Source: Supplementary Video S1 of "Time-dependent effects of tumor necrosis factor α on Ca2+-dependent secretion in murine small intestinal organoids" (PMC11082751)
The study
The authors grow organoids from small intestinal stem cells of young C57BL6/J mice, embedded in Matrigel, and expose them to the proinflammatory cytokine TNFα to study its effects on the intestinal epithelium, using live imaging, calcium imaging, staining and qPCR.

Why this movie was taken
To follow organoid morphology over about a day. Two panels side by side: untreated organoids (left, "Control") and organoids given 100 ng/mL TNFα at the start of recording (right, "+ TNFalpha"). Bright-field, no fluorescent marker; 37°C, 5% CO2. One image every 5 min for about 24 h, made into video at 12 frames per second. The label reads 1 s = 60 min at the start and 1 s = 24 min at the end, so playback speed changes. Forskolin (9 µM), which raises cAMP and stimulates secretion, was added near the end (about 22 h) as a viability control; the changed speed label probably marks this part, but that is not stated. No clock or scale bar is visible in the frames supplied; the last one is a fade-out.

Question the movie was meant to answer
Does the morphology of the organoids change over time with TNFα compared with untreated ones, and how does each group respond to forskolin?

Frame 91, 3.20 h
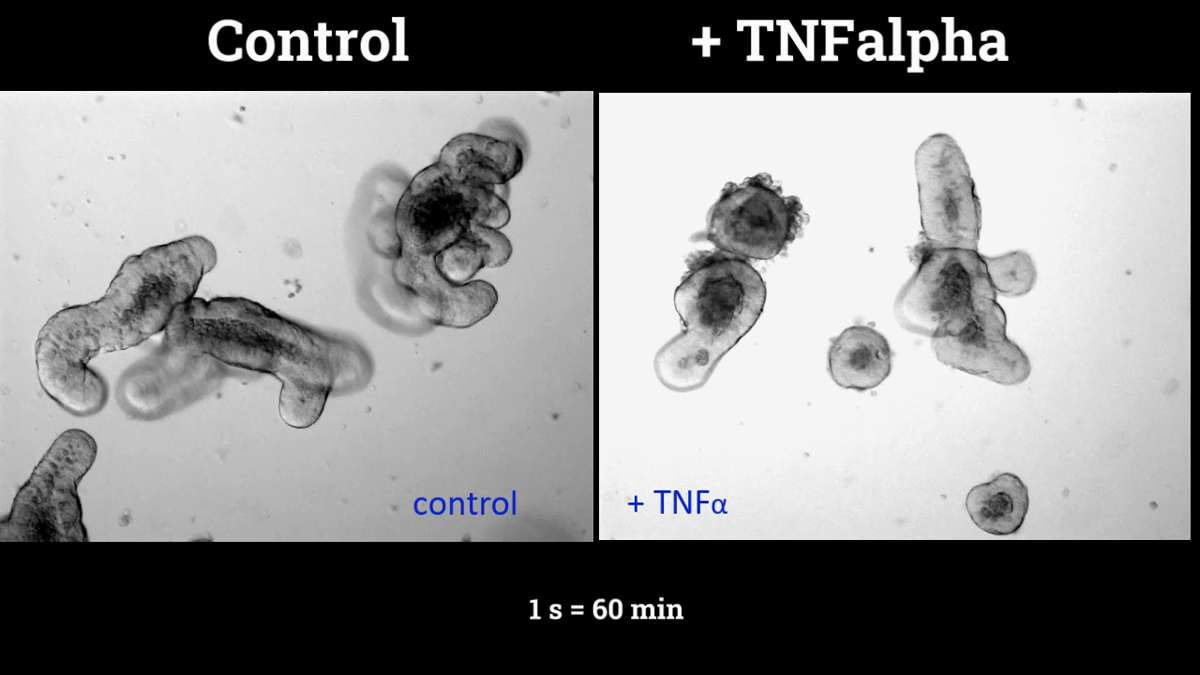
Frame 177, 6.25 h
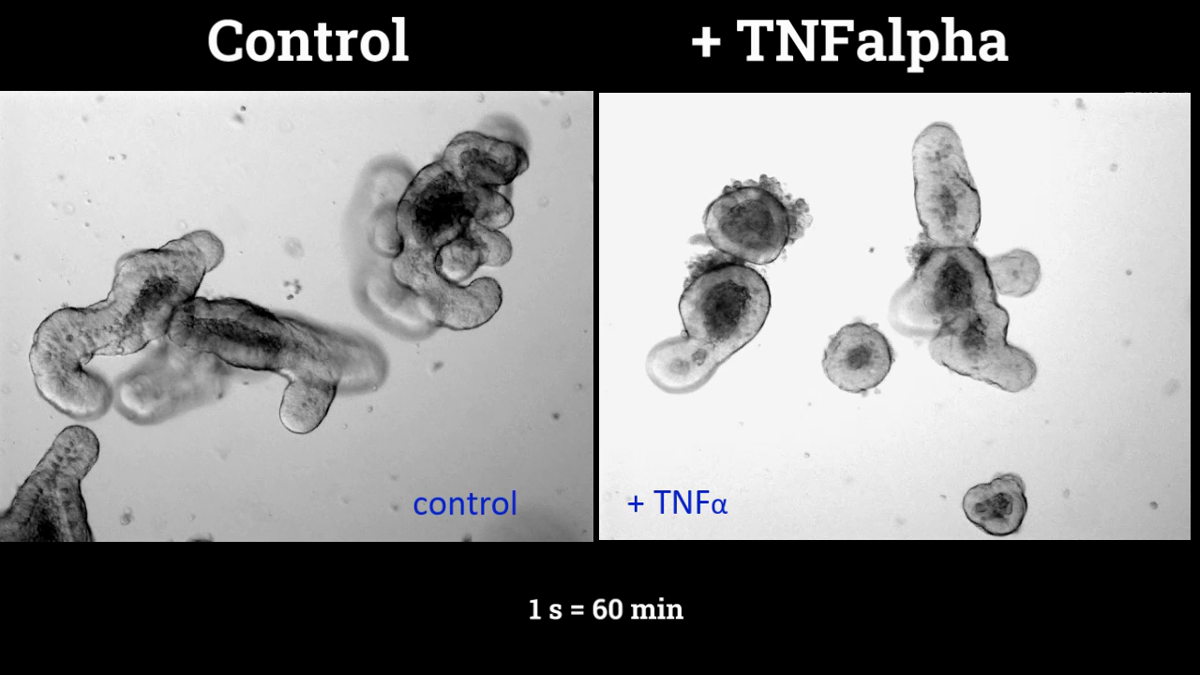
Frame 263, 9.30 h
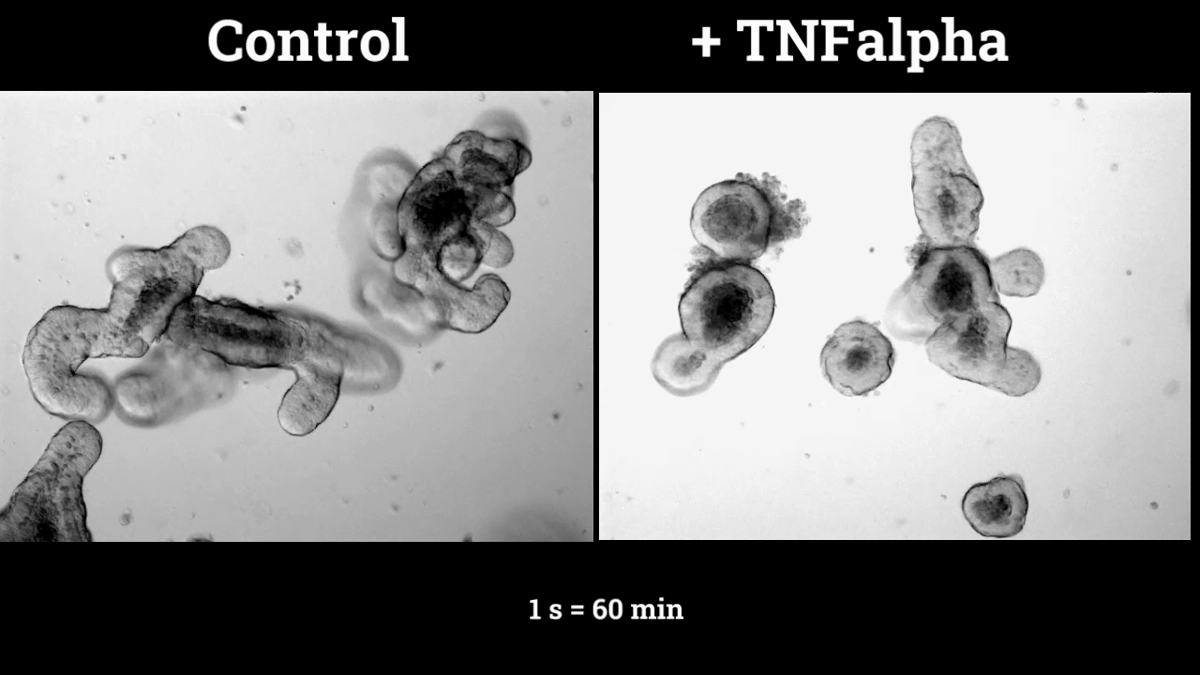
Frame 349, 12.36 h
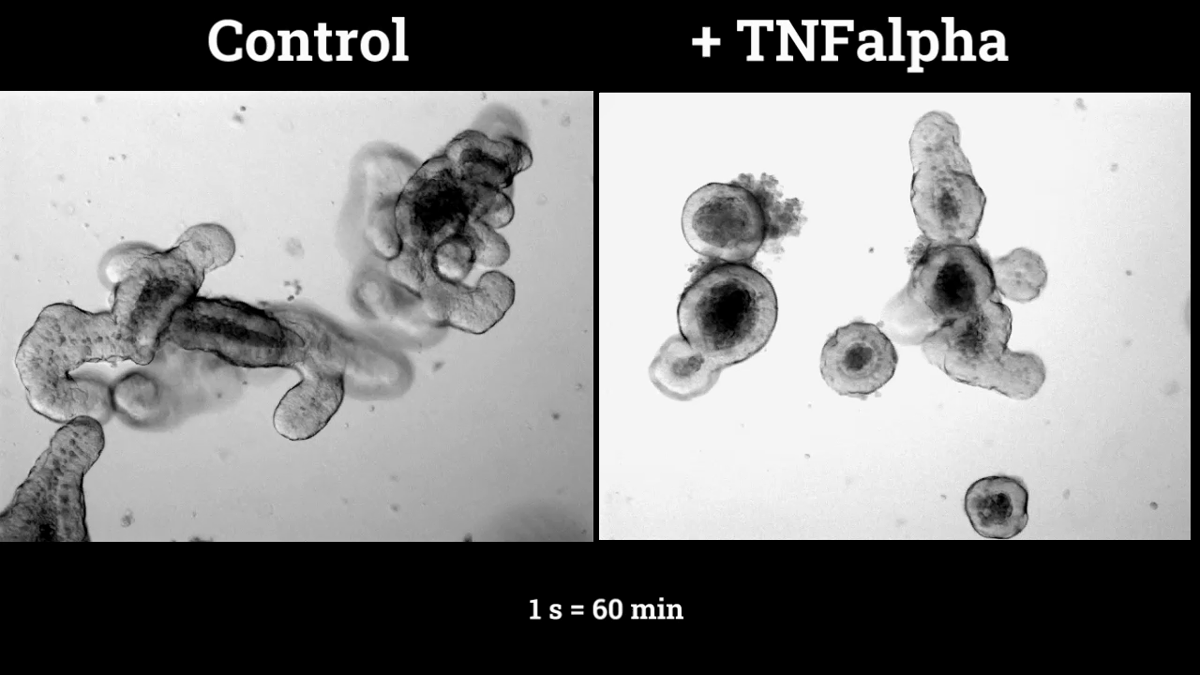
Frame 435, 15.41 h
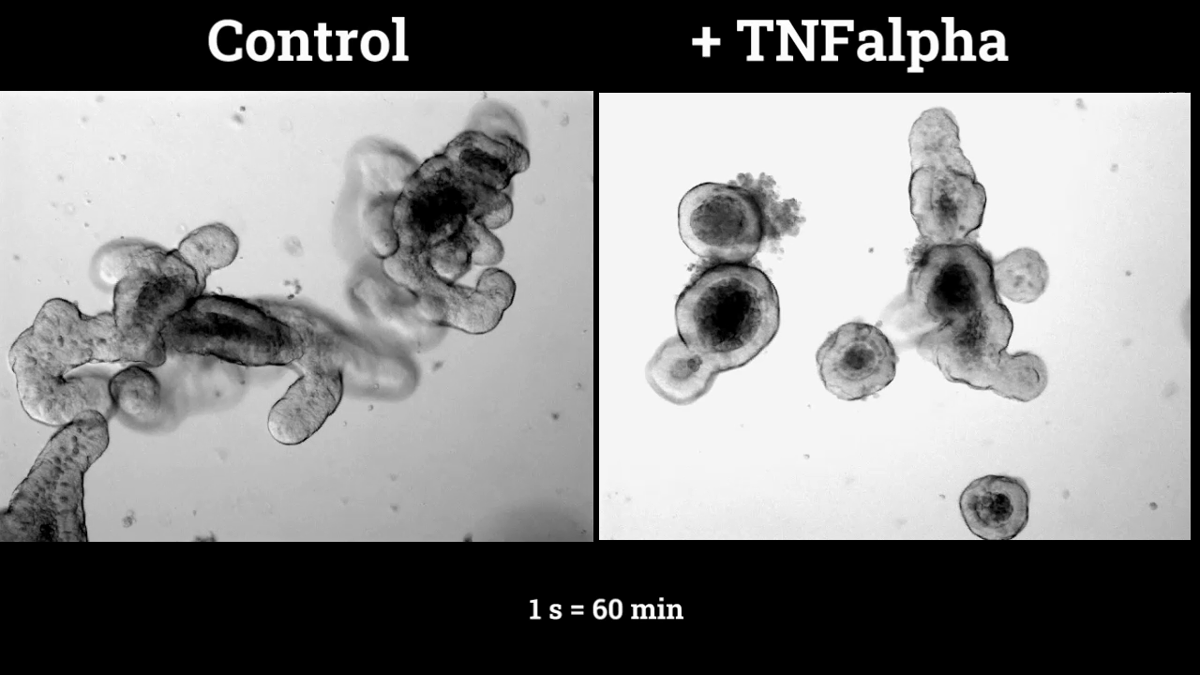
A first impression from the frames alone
A pale, lobed organoid extrudes rounded bodies basally, then re-forms as a smooth sphere that moves away from its dead shell and later swells with forskolin. Seen: rounded bodies appear on the outer surface from about 0.9 h, the whole wall darkens and the lobes are drawn in by about 2.7 h. From about 6 to 9.6 h a smooth pale wall emerges on the side away from the debris, with a dark arc between it and the dead clump, and the new sphere shifts away from the clump. It then swells with forskolin. Established: intestinal shedding is normally apical, into the lumen. Inference: this may be more than wound closure. A surviving patch may have rebuilt a whole sphere and left the dead part of the old sheet behind. The only organoid affected was also the only thin, pale, coreless, irregular one, so its starting state (differentiated, stretched or collapsed) may set its sensitivity to TNFα. One organoid cannot show that TNFα was the cause.

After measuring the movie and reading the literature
Gut organoid sheds bodies outward, rounds up, survives
In one of five TNFα-treated mouse gut organoids in view, rounded bodies, probably dying cells, came out of the outer surface from about an hour after treatment, after which the organoid shrank into a smooth ball, slid away from the heap and could still swell with forskolin a day later.

First the limits: this is 1 of 5 TNFα-treated organoids in one movie. No dead-cell or polarity stain, lineage mark or matched untreated organoid exists, so cause and cell identity are untested.

The observation itself is sound. The upper, pale, lobed organoid has a clean outer contour for 25 frames. Rounded bodies then appear one by one on its outer surface from frames 27-33 and form a thick clump by 77-95. None of the three main control organoids does this, but they are larger and differently shaped. The organoid also darkens (190 to 152, neighbour flat), though a brightness jump, a focus shift and a darkening core next door make the size of that change uncertain. Its lobes are drawn in: the silhouette falls by 13% and the area inside the traced rim by about a third.

Between about frames 205 and 300 it slides left. Both rims move while the outer debris and two isolated specks stay put. Dark material appears in the gap, perhaps a second discharge. With forskolin the silhouette grows by about 36%.

Was a sphere rebuilt from a surviving patch? I traced the rim around the organoid. It is present at 93-99% of angles in all 15 frames tested, longest gap 9 degrees, against at most 75% in scrambled data. This argues against large loss of the wall. It does not settle the matter: the sector touching the lower organoid is not tested, the left wall is blurred at frames 57-65, and bright-field cannot show that a rim is living epithelium. What is left behind looks like a heap of round bodies, not a sheet. The simpler account is a burst of cell death, contraction and rounding; that the bodies are dead cells and the outer side basal is inferred from other organoids.

Evidence against TNFα as the cause: two neighbours carry clumps at frame 1, and external material precedes TNFα in Fig 3. For it: onset near 1 h fits published shedding within 1.5 h and the lab's later 1 h delay.

Fig 5B prints this organoid before and after, debris cap included, without comment; Figs 5A and 6 plot only lumen size, and the text discusses luminal death. The nearest paper opened reports TNF rounding of mouse enteroids at this dose, explained by luminal shedding. What is left as new is the outward route, in one organoid. A nuclear label with caspase-3 stain, counting luminal and external bodies with and without TNFα, would test it.

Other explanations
1. Patch-derived rebuilding of a new sphere (first reader's): about 0.12. For: pale wall clearest on the side away from the heap; left wall blurred at frames 57-65, contact sector untested. Against: traced rim near-continuous in 15 of 15 frames, and no intermediate patch seen.
2. Handling or recovery event independent of TNFα (mechanically passaged fragment shedding and closing): about 0.35. For: clumps on two neighbours at frame 1 and external material beside untreated organoids in Figs 3 and 5B. Against: this organoid was clean until about 1 h. Compatible with the death-and-rounding account; it competes only over the cause.
3. Rupture with expulsion of luminal dead cells: about 0.15, mainly for the later discharge (dark bodies at the lower right wall); rupture by luminal debris is known. Against for the first wave: bodies arise at several sites while the core darkens.
4. Focus, drift or lamp artefact: below 0.05 for the bodies and movement; a real contributor to the grey values.
5. Apical-out polarity at the start: about 0.05; unstained, later swells around an internal lumen.

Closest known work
Nearest: PMC6879761 (opened at passages). Mouse enteroids given the same 100 ng/mL TNF become more spherical over 48 h, correlated with active caspase-3, explained by shedding into the lumen while junctions hold the remaining cells; in vivo shedding within 1.5 h. Same: dose, rounding, death. Differs: shedding described is luminal. Left as new: the time-resolved outward route, 1 organoid.
PMC12920202 (opened at passages): same lab; cytokine mix, no change for about 1 h, then swelling and rounding with luminal debris.
PMC8998079 (opened at passages): laser-damaged mouse colon organoids repair, damaged cells invaginating into the lumen.
PMC11342180 (opened at passages): luminal debris exerts pressure and can rupture organoids.
PMC8459343 and PMC10482390: abstracts only; TNF plus IFNγ kill intestinal cells; basal extrusion in Xenopus.

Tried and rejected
Automatic right-rim detection failed in several frames; kymograph used. Debris-tip template tracking hit its search limit and jumped between similar bodies; discarded. Speck tracking: only two isolated specks are valid; other candidates were texture inside organoids. Silhouette cannot separate wall from adherent bodies, and the traced-rim area includes part of the lower organoid's wall in places, so both area losses are approximate. The rim trace does not test the contact sector. 'Only organoid affected' narrowed: the only one of 5 seen making a burst, but two neighbours carry clumps from frame 1. 'Coreless' overstated: faint grey core at frame 1. 'Dead shell' not supported: a heap of rounded bodies.

